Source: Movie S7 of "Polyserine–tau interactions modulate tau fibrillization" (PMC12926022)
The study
The authors test whether and how polyserine domains, such as the 42-residue stretch in the protein SRRM2, affect tau aggregation, in cultured cells and with purified proteins.

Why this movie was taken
It follows labelled tau seeds in living cells whose stress granules carry polyserine; a companion movie uses G3BP1 without polyserine. The cells are HEK293T tau biosensor cells expressing fluorescently tagged tau repeat domain (P301S) and, stably, mRuby-G3BP1-polyserine42. Magenta: mRuby-G3BP1-polyserine42, marking stress granules, induced with the translation inhibitor pateamine A. White: transfected recombinant tau seeds carrying a Janelia Fluor dye (549 in the legend; the methods describe 646). Green: the cells' own tagged tau, diffuse or aggregated. Blue: nuclei (Hoechst). Single merged panel, live imaging, one image every 10 min. The text states 16 h, but the printed clock (apparently h:min) reads 18:00 in the last frame; it is not legible in the first. Many file frames are repeats. Scale bar 10 µm.

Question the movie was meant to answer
Where in the cell are the tau seeds and any tau aggregates over time, and how, if at all, do their positions relate to the magenta granules?

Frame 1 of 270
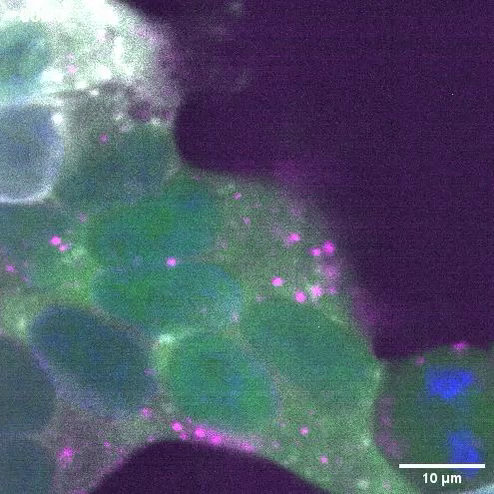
These HEK293T cells carry a reserve of soluble tau repeat domain whose P301S mutation makes it prone to aggregate. Transfected tau seeds should act as templates, recruiting that tau into growing aggregates once they reach the cytosol. Pateamine A disrupts eIF4A-dependent translation initiation, so stalled mRNAs and their proteins condense with G3BP1 into stress granules. Here G3BP1 also brings polyserine into those granules, and the experiment asks whether seeds meet them and whether tau then aggregates there.

The stress response is already under way: several cells hold compact, submicron to roughly micron-sized G3BP1-polyserine granules in the cytoplasm, many near the cell edge and few, if any, clearly inside nuclei. The cells' own tau is still mostly diffuse through cytoplasm and nuclei, with no unmistakable large aggregate. Seed signal is very uneven. One cell is flooded with it, its neighbour has a bright rim, and an adjacent cell contains small puncta; these may be seeds still in lipid complexes or endosomes, which the image cannot distinguish from free cytosolic seeds. Most granules lack obvious seed signal, though one in the central cluster looks whitish, which could also be overlapping tau and G3BP1. At the margin, a cell with two separated chromatin masses appears to be in late mitosis.

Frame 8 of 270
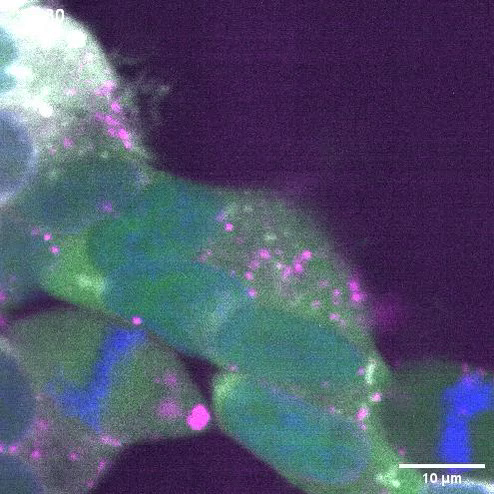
The cells are still building stress granules: over the first half hour the visible granules rise from about 30 to 50, while their typical diameter stays near 1 µm. Clear coarsening is confined to the cell beside the concave free edge, which is also entering mitosis. There a row of G3BP1-polyserine granules first gathers into an irregular mass, and by now a single rounded body of about 3 µm sits at the tip of the dividing cell. This fits liquid-like fusion, though crowding as the cell retracts could also press granules together. That cell's chromatin condenses from a smooth interphase nucleus into a plate, so pateamine A has not stopped mitotic entry.

The margin cell's two chromatin masses now look like one continuous, branched band, so my late-mitosis reading was probably wrong; prometaphase or metaphase fits better.

New granules line the boundary of the seed-flooded cell, formed there or brought into focus. Most endogenous tau remains diffuse. A whitish streak lies near granules at one cell corner, but proximity alone does not show recruitment.

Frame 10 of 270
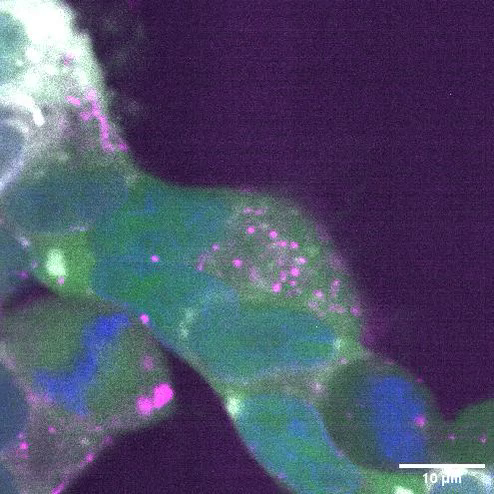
Transfected seeds are gathering into visible clusters, but nothing yet shows that the cells' own tau is being converted. In the wedge of tau-rich cytoplasm between neighbouring nuclei, a compact body seen at 00:20 spread into a hazy patch and is now compact again, about 2-3 µm long. Its biosensor signal barely exceeds that of the cytoplasm around it, so the added brightness is mainly seed. A small G3BP1-polyserine granule touches one end. Another bright focus sits at a neighbouring cell's tip, with no obvious granule against it. Seeded templating would add a lasting biosensor surplus to such foci, so that and growth are the tests. The streak noted earlier at the cell corner has shrunk and lost its adjacent granules, so that proximity was not lasting.

Granules in the mitotic cell now form a lobed cluster that has not rounded up, suggesting contact with slow or incomplete fusion. Its chromatin remains an unseparated plate. The margin cell, now rounded, holds a broader chromatin mass beside a cleft, possibly a cleavage furrow, though the right-hand cell could simply be a neighbour.

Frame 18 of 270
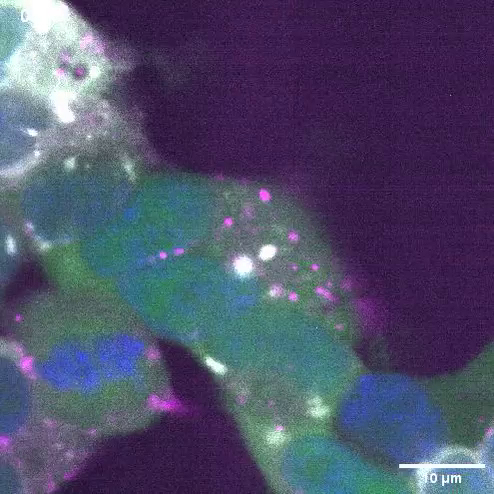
Seed-bright bodies have appeared inside the cytoplasm richest in stress granules. Over roughly 30 min, one faint focus becomes two, which then brighten into dense, rounded bodies of about 2 µm among the G3BP1-polyserine granules, while fewer small granules remain in view. Their edges show no more biosensor signal than the surrounding cytoplasm, so they are best read as seeds clustering or moving into focus, with any recruited tau still too little to see or hidden by saturation. Both bodies lie mainly between granules at 01:10, although granules touched one of them at 01:00, and a smaller pale focus partly overlaps another granule.

The wedge body spread out and faded from view, perhaps by leaving the focal plane. A rod-like seed focus now lies along the free edge without an obvious granule, so granule contact is not universal.

The mitotic cell's plate rotates and broadens but does not separate. Its large granule is drawn into a dim smear at the cell tip, which suggests deformability or partial loss from focus. The margin cell has left mitosis: by 00:50 its chromatin has relaxed into a rounded interphase nucleus, though its sister, if it divided, is not visible here.

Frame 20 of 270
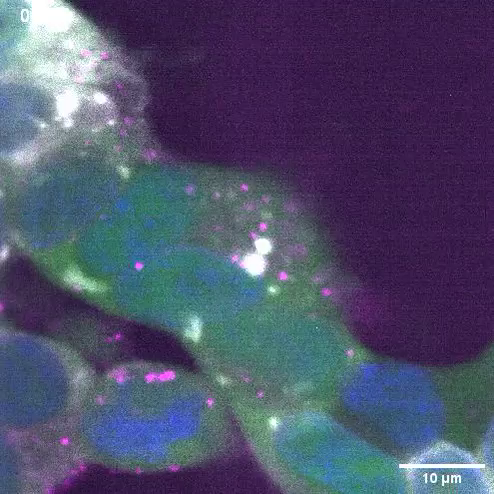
The two seed-bright bodies persist and have come together in the granule-rich cytoplasm, which strengthens the case that they are real assemblies. They meet as two distinct lobes rather than rounding into one drop, as solid clusters would, although the interval is short. Their combined area is little changed and their edges still show no surplus of biosensor, so neither growth nor tau recruitment is visible yet. Small G3BP1-polyserine granules now lie against or very near both, closer than before, while most granules in this cell remain free of bright seed signal. Granules could be docking on the seeds, or the crowded cytoplasm may simply be bringing them together. The saturated bodies would hide any granule protein inside.

Two elongated seed-rich patches lie along cell edges, mostly away from granules; one of them is probably the wedge body back in view.

The mitotic cell has shifted and rounded, and its chromatin now curves around cleared cytoplasm, still unsegregated, suggesting a delayed or tilted plate. Its granules form a sharp, lobed row at the cortex, so the earlier smear was not dissolution.

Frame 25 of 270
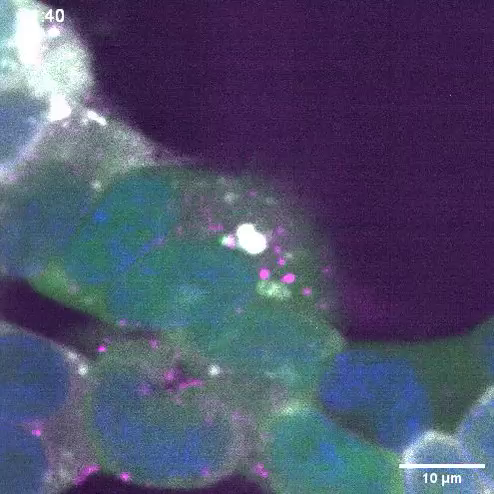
The seed-bright bodies are consolidating in the granule-rich cytoplasm. Their two lobes pack into one body about 4 µm long, still bean-shaped rather than spherical, so adhesion of solid assemblies fits better than rapid liquid fusion. A smaller focus now sits beside it in direct contact with a G3BP1-polyserine granule. The pale focus below has spread into a lumpy patch about 4 µm wide, with two bright granules at its edge. This patch carries slightly more biosensor than the cytoplasm around it, the first hint that endogenous tau is being recruited, whereas the main body still shows no such surplus. Granules could be supplying or concentrating tau at the patch, or assemblies drifting together and into focus could look the same. Contact is again not universal: the patches along the cell edges have largely faded, and a compact seed focus at the cell junction has no granule against it.

The mitotic cell's chromatin has given way to one large, dim, rounded nucleus, without visible segregation. Mitotic slippage is possible, since blocked translation would prevent cyclin B replacement, but one daughter could lie out of focus. The cell has spread against its neighbours, and its granule row has broken up, leaving a streak in the closing cleft.

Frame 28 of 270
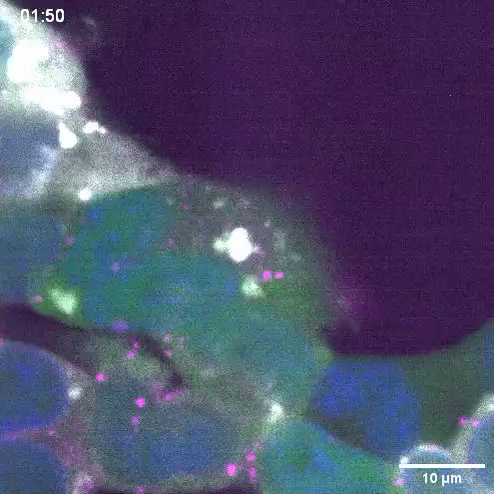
The wedge body beside the cleft is back in view rather than newly made. The same tau-rich pocket of cytoplasm held a compact body at 00:20, 00:40-00:50 and 01:30, so its reappearance at about 3 µm fits an existing seed cluster moving through the focal plane. It stands out little from its surroundings in biosensor signal, so it does not show new templating. The nearest G3BP1-polyserine granule lies close by but not against it.

In the granule-rich cytoplasm, the small satellite focus has joined the main seed-bright body, which stays lobed as an adhering solid would, with a tiny granule at its edge. The lumpy patch has compacted and brightened, yet it has moved slightly away from its two granules. Contact there looks loose or transient rather than a stable attachment. Fewer granules remain visible around these bodies, through fusion, dissolution or focus.

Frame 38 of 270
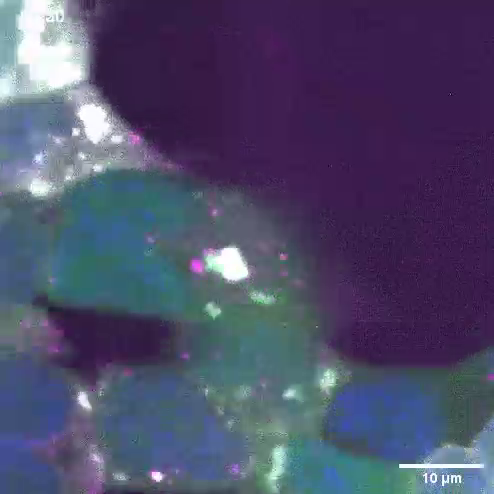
The main aggregate now looks like a seed-dense core with endogenous tau beginning to accumulate on one side: biosensor signal dominates its side lobe, while the core stays saturated. It persists without rounding up or clearly growing. G3BP1-polyserine granules touch or nearly touch its lower face, then separate, and now a granule of about 1.5 µm abuts the tau-rich lobe. Such shifting contact suggests repeated docking, possibly delivering or concentrating tau, though crowding could also cause it, and image detail is coarse here, so small granules may be missed. In a lower cell, one granule now has a whitish centre, a candidate for seed or tau inside or above it.

The body by the cleft vanished again within 10 min, as expected of a cluster that drifts in and out of focus. The lumpy patch now appears as two separate pieces, and other seed-bright foci without a biosensor surplus lie along cell junctions, mostly without granules.

In the seed-laden neighbour, bright bodies gather into one mass and the haze gives way to puncta, perhaps through endolysosomal sorting or aggregation.

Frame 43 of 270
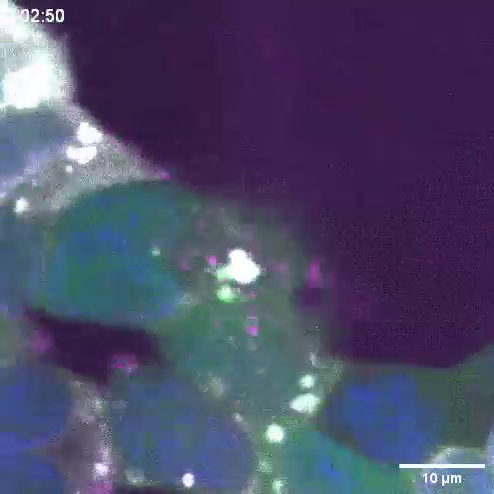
Tau assemblies are gathering around the main aggregate, with a stress granule still beside it. The pieces of the lumpy patch have shifted, and a compact body about 2 µm across, rich in endogenous tau, now lies just below its tau-rich lobe. The core hardly grows, so coalescence explains this better than rapid templating. A G3BP1-polyserine granule is at or near that lobe in three successive images, so contact may be more lasting than before, but coarse image detail here prevents a size comparison or proof that it is the same granule.

In the lower cell, the white-centred granule has given way to an almost wholly white body. Tau or seed may have accumulated in the granule, or a separate body may have replaced it. Junctional seed foci have become brighter and rounder, still without a biosensor surplus; a granule briefly lay where one now sits, but none is visible there, possibly masked by saturation.

In the seed-laden neighbour, the mass has split into two bodies and many puncta have gone, so my reading of progressive gathering and sorting was premature.

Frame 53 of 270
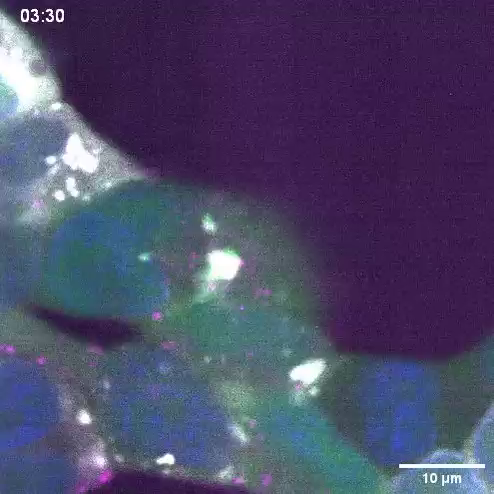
Endogenous tau is being added in the granule-rich cell, while elsewhere seeds are only clumping. Along the junction near the free edge, separate seed-bright bodies line up into a rod about 5 µm long, then draw into one wedge-shaped mass within 20 min. That mass shows no biosensor surplus at its edges, so it is a seed cluster brought together by movement and adhesion rather than templating. No granule is visible against it until the end, when a small one appears at its lower face.

The main aggregate stays about 4-5 µm across, but its edge now carries a clear biosensor surplus that was absent at 01:40. Its tau-rich lobe brightens into the core, and the body below gives way to a hazy tail containing a granule. A small G3BP1-polyserine granule sits at or beside the core's outer flank in four successive images, the most sustained contact so far, though it need not be the same granule. Polyserine may be adhering to the tau surface.

Of the two nuclei that lay side by side next to the aggregate, one now fills the plane and the other shows only as a dim cap. A small tau-rich focus persists over the nucleus without a granule; whether it lies inside is unclear.

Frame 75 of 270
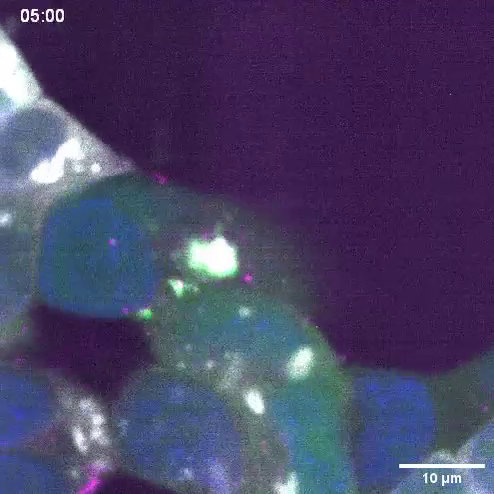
Endogenous tau is now probably building up on the seed-dense core: the main aggregate grows from about 4 to nearly 6 µm across and gains a biosensor-bright rim. Part of this is coalescence, since the small tau body above it touches and joins while the side lobe spreads. The broader rim suggests that templating also contributes, and diffuse tau in the adjacent nucleus may be dimming as the soluble pool is drawn down. Two small tau-rich bodies end up separate, between the aggregate and the nucleus, one perhaps shed from the side lobe.

G3BP1-polyserine granules repeatedly surround the aggregate, but most stay slightly apart. Only a faint one now touches its upper edge, so the sustained flank contact I noted did not become a stable attachment. Granules could still be supplying tau between contacts, but the rim is thick where no granule is visible.

The focus over the nucleus reached its margin and then vanished, favouring a perinuclear position. As the cleft widens, the granule mass at its edge fades, through dispersal or loss of focus.

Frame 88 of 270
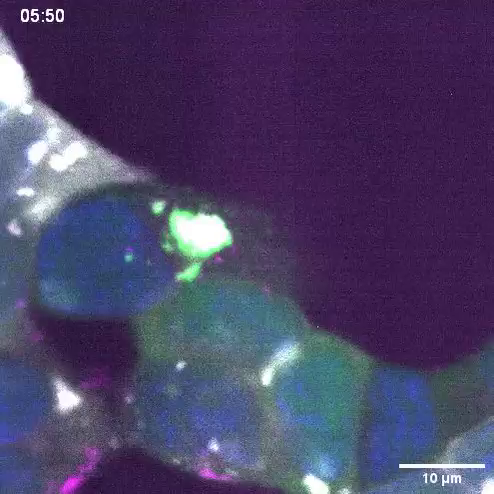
The granule-rich cell is now probably converting its soluble tau into aggregate. The main aggregate grows from about 6 to 7 µm across, and its biosensor-rich rim thickens on the side facing the nucleus, most clearly from about 05:30. Over the same period diffuse tau fades from that cell's nucleus and cytoplasm, while neighbouring cells keep theirs. Bleaching should have dimmed both, so depletion by templating fits better, and inhibited translation would limit replacement. This strengthens the drawdown I only suspected earlier.

Smaller tau bodies also sharpen: a faint one beside the nucleus becomes a compact focus over 40 min, through growth or a focal shift, and the one below the aggregate lengthens and nearly joins it.

G3BP1-polyserine granules stay small and scattered. One lies close to the aggregate's lower flank, and another near a new focus overlying the nucleus, but the thickening rim has none visible. A granule touches the junctional mass only at 05:30. Stable contact therefore seems unnecessary for continued growth, though the saturated core could conceal G3BP1.

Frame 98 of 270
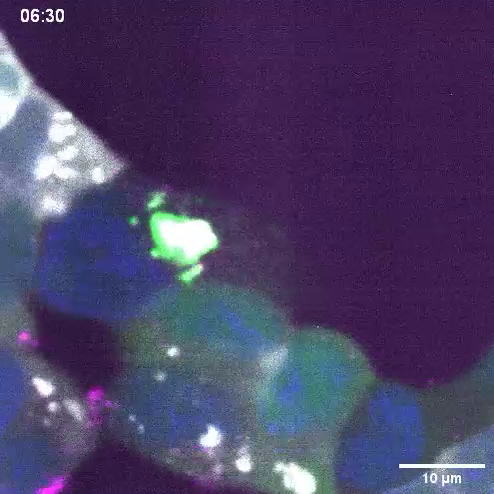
The granule-rich cell is now emptying its soluble tau into aggregate at the fastest rate so far. Between 05:50 and 06:30 its nuclear biosensor drops from about half to about one sixth of its 04:00 level, while the adjacent cell keeps its own, and the main aggregate's area grows by nearly a third, to about 9 by 7 µm, as its biosensor-rich rim thickens. Templating with little replacement explains both. Growth is also partly local gathering: the small tau bodies between aggregate and nucleus give way to a bump on the rim by 06:10. The focus over the nucleus shifts toward the aggregate, disappears at 06:20, and a similar one sits at the nuclear margin at 06:30. If it is the same body, it lies outside the nucleus and may be travelling inward.

G3BP1-polyserine is sparse here; specks pass near the satellites, but none stays on the rim. In the lower cell, however, pinkish-white bodies among granules at 06:00 are followed by saturated ones, with granule signal nearby afterwards. Seeds may be accumulating in or on granules there, although movement and overlap remain possible and no biosensor surplus appears. The junctional mass has faded to haze, probably by leaving focus.

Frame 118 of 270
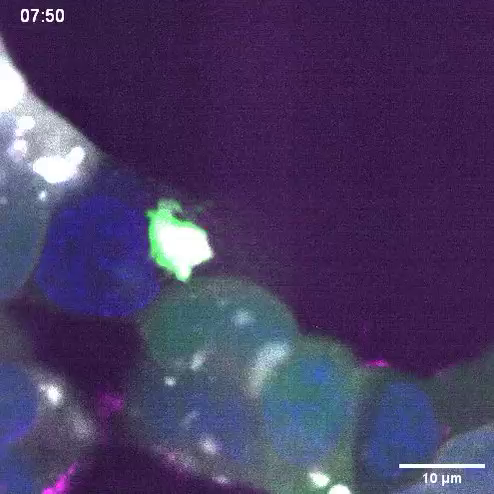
The main aggregate is now enlarging chiefly by collecting satellites, which fits a cell whose soluble tau is nearly spent. The body below it touches by 06:40 and becomes a fixed point on the rim. The one above merges by 07:10 as an irregular, loop-like lobe. These additions stretch the aggregate to about 10 µm long, while its seed-dense core and width hardly change. The lobes stay jagged for at least 40 min, so they adhere like solids rather than flowing together, and crowding or transport probably brings them in.

G3BP1-polyserine specks appear in nearby cytoplasm, including one within 2 µm of the rim at 07:10, but none stays on it, so persistent granule contact seems unnecessary for this gathering. In the lower cell, granule signal still surrounds white bodies around 07:00, but both dwindle by 07:50, so lasting accumulation there is doubtful. Neighbouring cells retain diffuse tau. In the seed-laden cell, bright bodies repeatedly cluster and separate without a distinct tau rim, so many may still be trapped in vesicles.

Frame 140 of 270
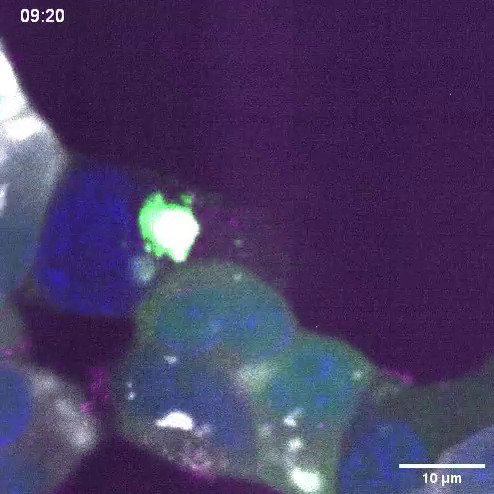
The main aggregate has stopped enlarging and is tightening up, as expected once soluble tau is nearly spent. The loop-like lobe it gained earlier shrinks into short projections from about 08:30. Its length falls from roughly 9-10 to 8 µm while the seed-dense core and biosensor-rich rim persist. Settling of adhered pieces would explain this, though rotation or tilt could also shorten its outline. The host nucleus stays nearly clear of diffuse tau. A pale body about 2-3 µm wide sharpens at the nuclear edge from 08:30, perhaps a seed-rich satellite, but it lacks a distinct tau rim.

One or more G3BP1-polyserine specks pass 3-5 µm from the aggregate without visible docking, so its persistence needs no obvious granule contact. In the cell below, small foci are replaced by a saturated crescent about 4 µm long, with granule material nearby. This revives possible accumulation beside granules there, but diffuse tau persists in that cell's neighbours and seed clustering alone could look the same.

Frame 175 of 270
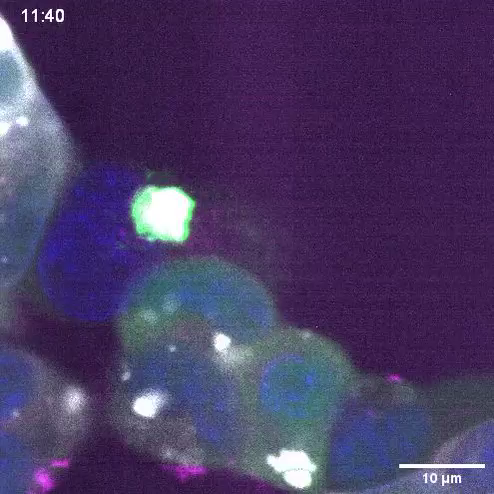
The main aggregate is rearranging rather than growing. Its projections are drawn in, but its area stays near 40 µm2: its length eases from about 9 to 8 µm while its width stays near 7 µm, leaving a blocky, smoother-edged body with biosensor-rich tau around its seed-dense core. Settling of adhered solids fits, although rotation could contribute. A tau-rich fragment above it separates by 09:40 and then fades, so not every piece is retained. The host cell remains depleted of diffuse tau. A G3BP1-polyserine speck comes within about 0.5 µm of the aggregate's lower tip at 10:00 and others pass within 1-2 µm up to 11:00, but none stays.

In the lower cells, granule material gathers along the outer edge, several microns from the former crescent, now a compact body, which weakens my case for accumulation beside granules there; a small seed-bright spot meets that material only briefly, at 11:00. A neighbour's foci repeatedly join and split before forming a 5-6 µm cluster. With no tau rim and diffuse tau persisting, seed clustering fits better than templating. In the seed-laden cell, a bright body briefly sits inside a darker round compartment, supporting vesicular trapping.

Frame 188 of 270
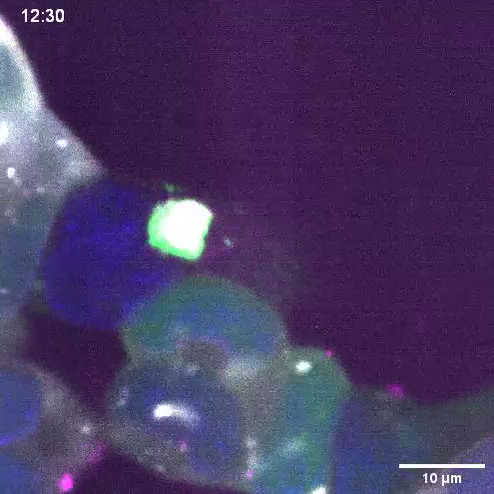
The main aggregate now behaves as a stable solid, with neither new growth nor disassembly. It stays about 7 µm across and keeps its seed-dense core and the thicker biosensor-rich tau on its nuclear side, where a short projection extends and retracts without detaching. The host cell remains depleted of diffuse tau while its neighbours keep theirs, so a spent soluble pool still best explains the plateau. Dim G3BP1-polyserine haze and an occasional speck lie in the nearby cytoplasm, but no granule docks.

The seed-rich cluster in the lower neighbour behaves differently: it breaks into several rounded bodies by 11:50, which separate and move toward the cell margin or out of focus. With no tau rim and diffuse tau retained, mobile vesicles carrying seeds are more likely than one solid aggregate. The body overlying the adjacent nucleus also stretches, rounds and curves again.

Granules along these cells' outer edge fade after 12:00, while one at the free edge persists without gaining visible tau. Granules alone are evidently not sufficient for aggregation here.

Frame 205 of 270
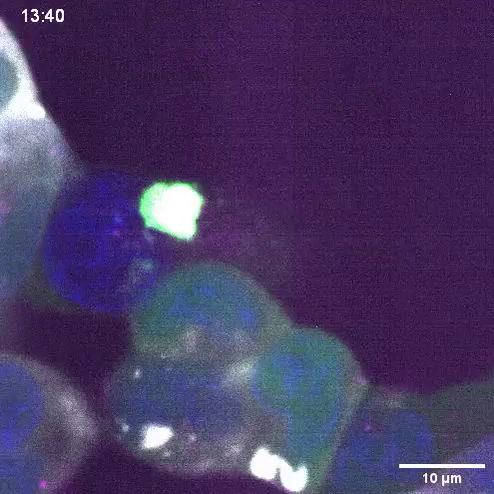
The main aggregate holds its plateau: it stays about 7 µm across, with biosensor-rich tau still thickest toward the nucleus, and shifts along with its host cell. Nearly all diffuse tau remains gone from that cell, so little substrate is left for templating. A pale, patchy body appears over the lower nucleus from about 13:00, but its dimness and lack of a tau rim leave its identity open. G3BP1-polyserine forms only haze and small specks here, none of them held at the rim.

In the lower cells, bright seed-rich material gathers into a compact 3-4 µm body and, at the outer margin, a two-lobed mass about 7 µm long. Part of that mass entered the field as the cells shifted. Neither has a distinct tau rim and diffuse tau persists nearby, so seed clustering still fits better than templating, though saturation could hide tau.

Granules at the outer and free edges shrink or fade, so the free-edge granule I called persistent did not last; dissolution and focal loss are both possible.

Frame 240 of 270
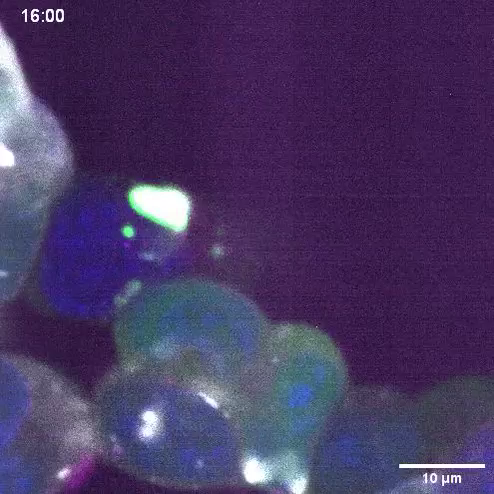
The main aggregate remains a solid, but it is remodelling and probably sheds a small piece. A tau-rich bump on its nuclear side at 14:00 is a separate focus by 14:20. This body, about 1-1.5 µm across, is rich in biosensor with little seed signal, unlike the core. It persists to 16:00, drifting 2-3 µm away over or beside the nucleus. Weakly attached, newly templated tau breaking off the rim would explain it, although a satellite entering focus is possible. Between 13:50 and 14:50 the aggregate's profile loses about a quarter of its area, staying about 8 µm long but narrowing from 6.5 to below 5 µm into a smooth wedge with a thinner biosensor-rich rim, through packing or rotation. My earlier view of no disassembly was therefore too firm. The host cell stays depleted of diffuse tau, so neither body has much substrate for growth. A G3BP1-polyserine speck touches the rim in one image at 13:50, and others pass near the fragment, without visible lasting attachment.

In the lower cells, seed-rich bodies join, split and relocate while diffuse tau persists, still favouring mobile seed clusters. At 16:00, a broad granule-protein patch lies beside a white body at another cell's edge; that single contact cannot show recruitment.

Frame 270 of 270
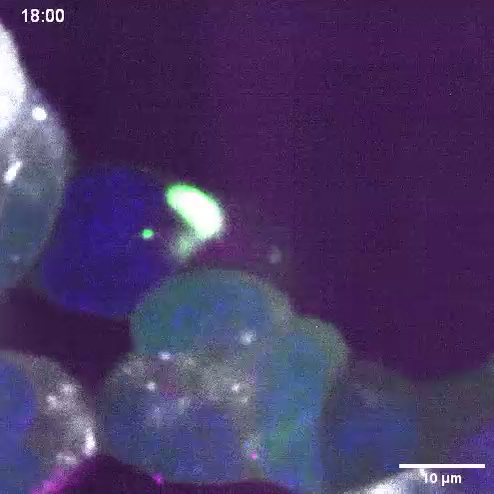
The main aggregate keeps rearranging without net growth, as expected with little soluble tau left. Its seed-dense core narrows into a bean, the whole about 8 µm long and 4-5 µm wide, and a hazy, tau-positive tail of about 3 µm becomes clear at its lower end from 17:40. Paler material lay nearby earlier, so loose tau may be attaching, though shedding or a tilted aggregate could look similar. The small tau focus over or beside the nucleus persists to 18:00 at about 1 µm. Its failure to grow fits exhausted substrate.

G3BP1-polyserine remains a dim haze near the tail. A speck comes within about 0.5 µm of the aggregate's upper edge at 16:50 but is gone 10 min later, so no docking lasts. Over the whole movie, the main seed body arose among granules and touched them repeatedly, but most tau was added later without stable visible contact. A role for polyserine in initiation remains possible.

In the lower cells, seed-rich bodies briefly join at 16:20, then leave view by 17:00, and scattered puncta remain. Diffuse tau persists, again favouring mobile seed clusters over templated aggregates.

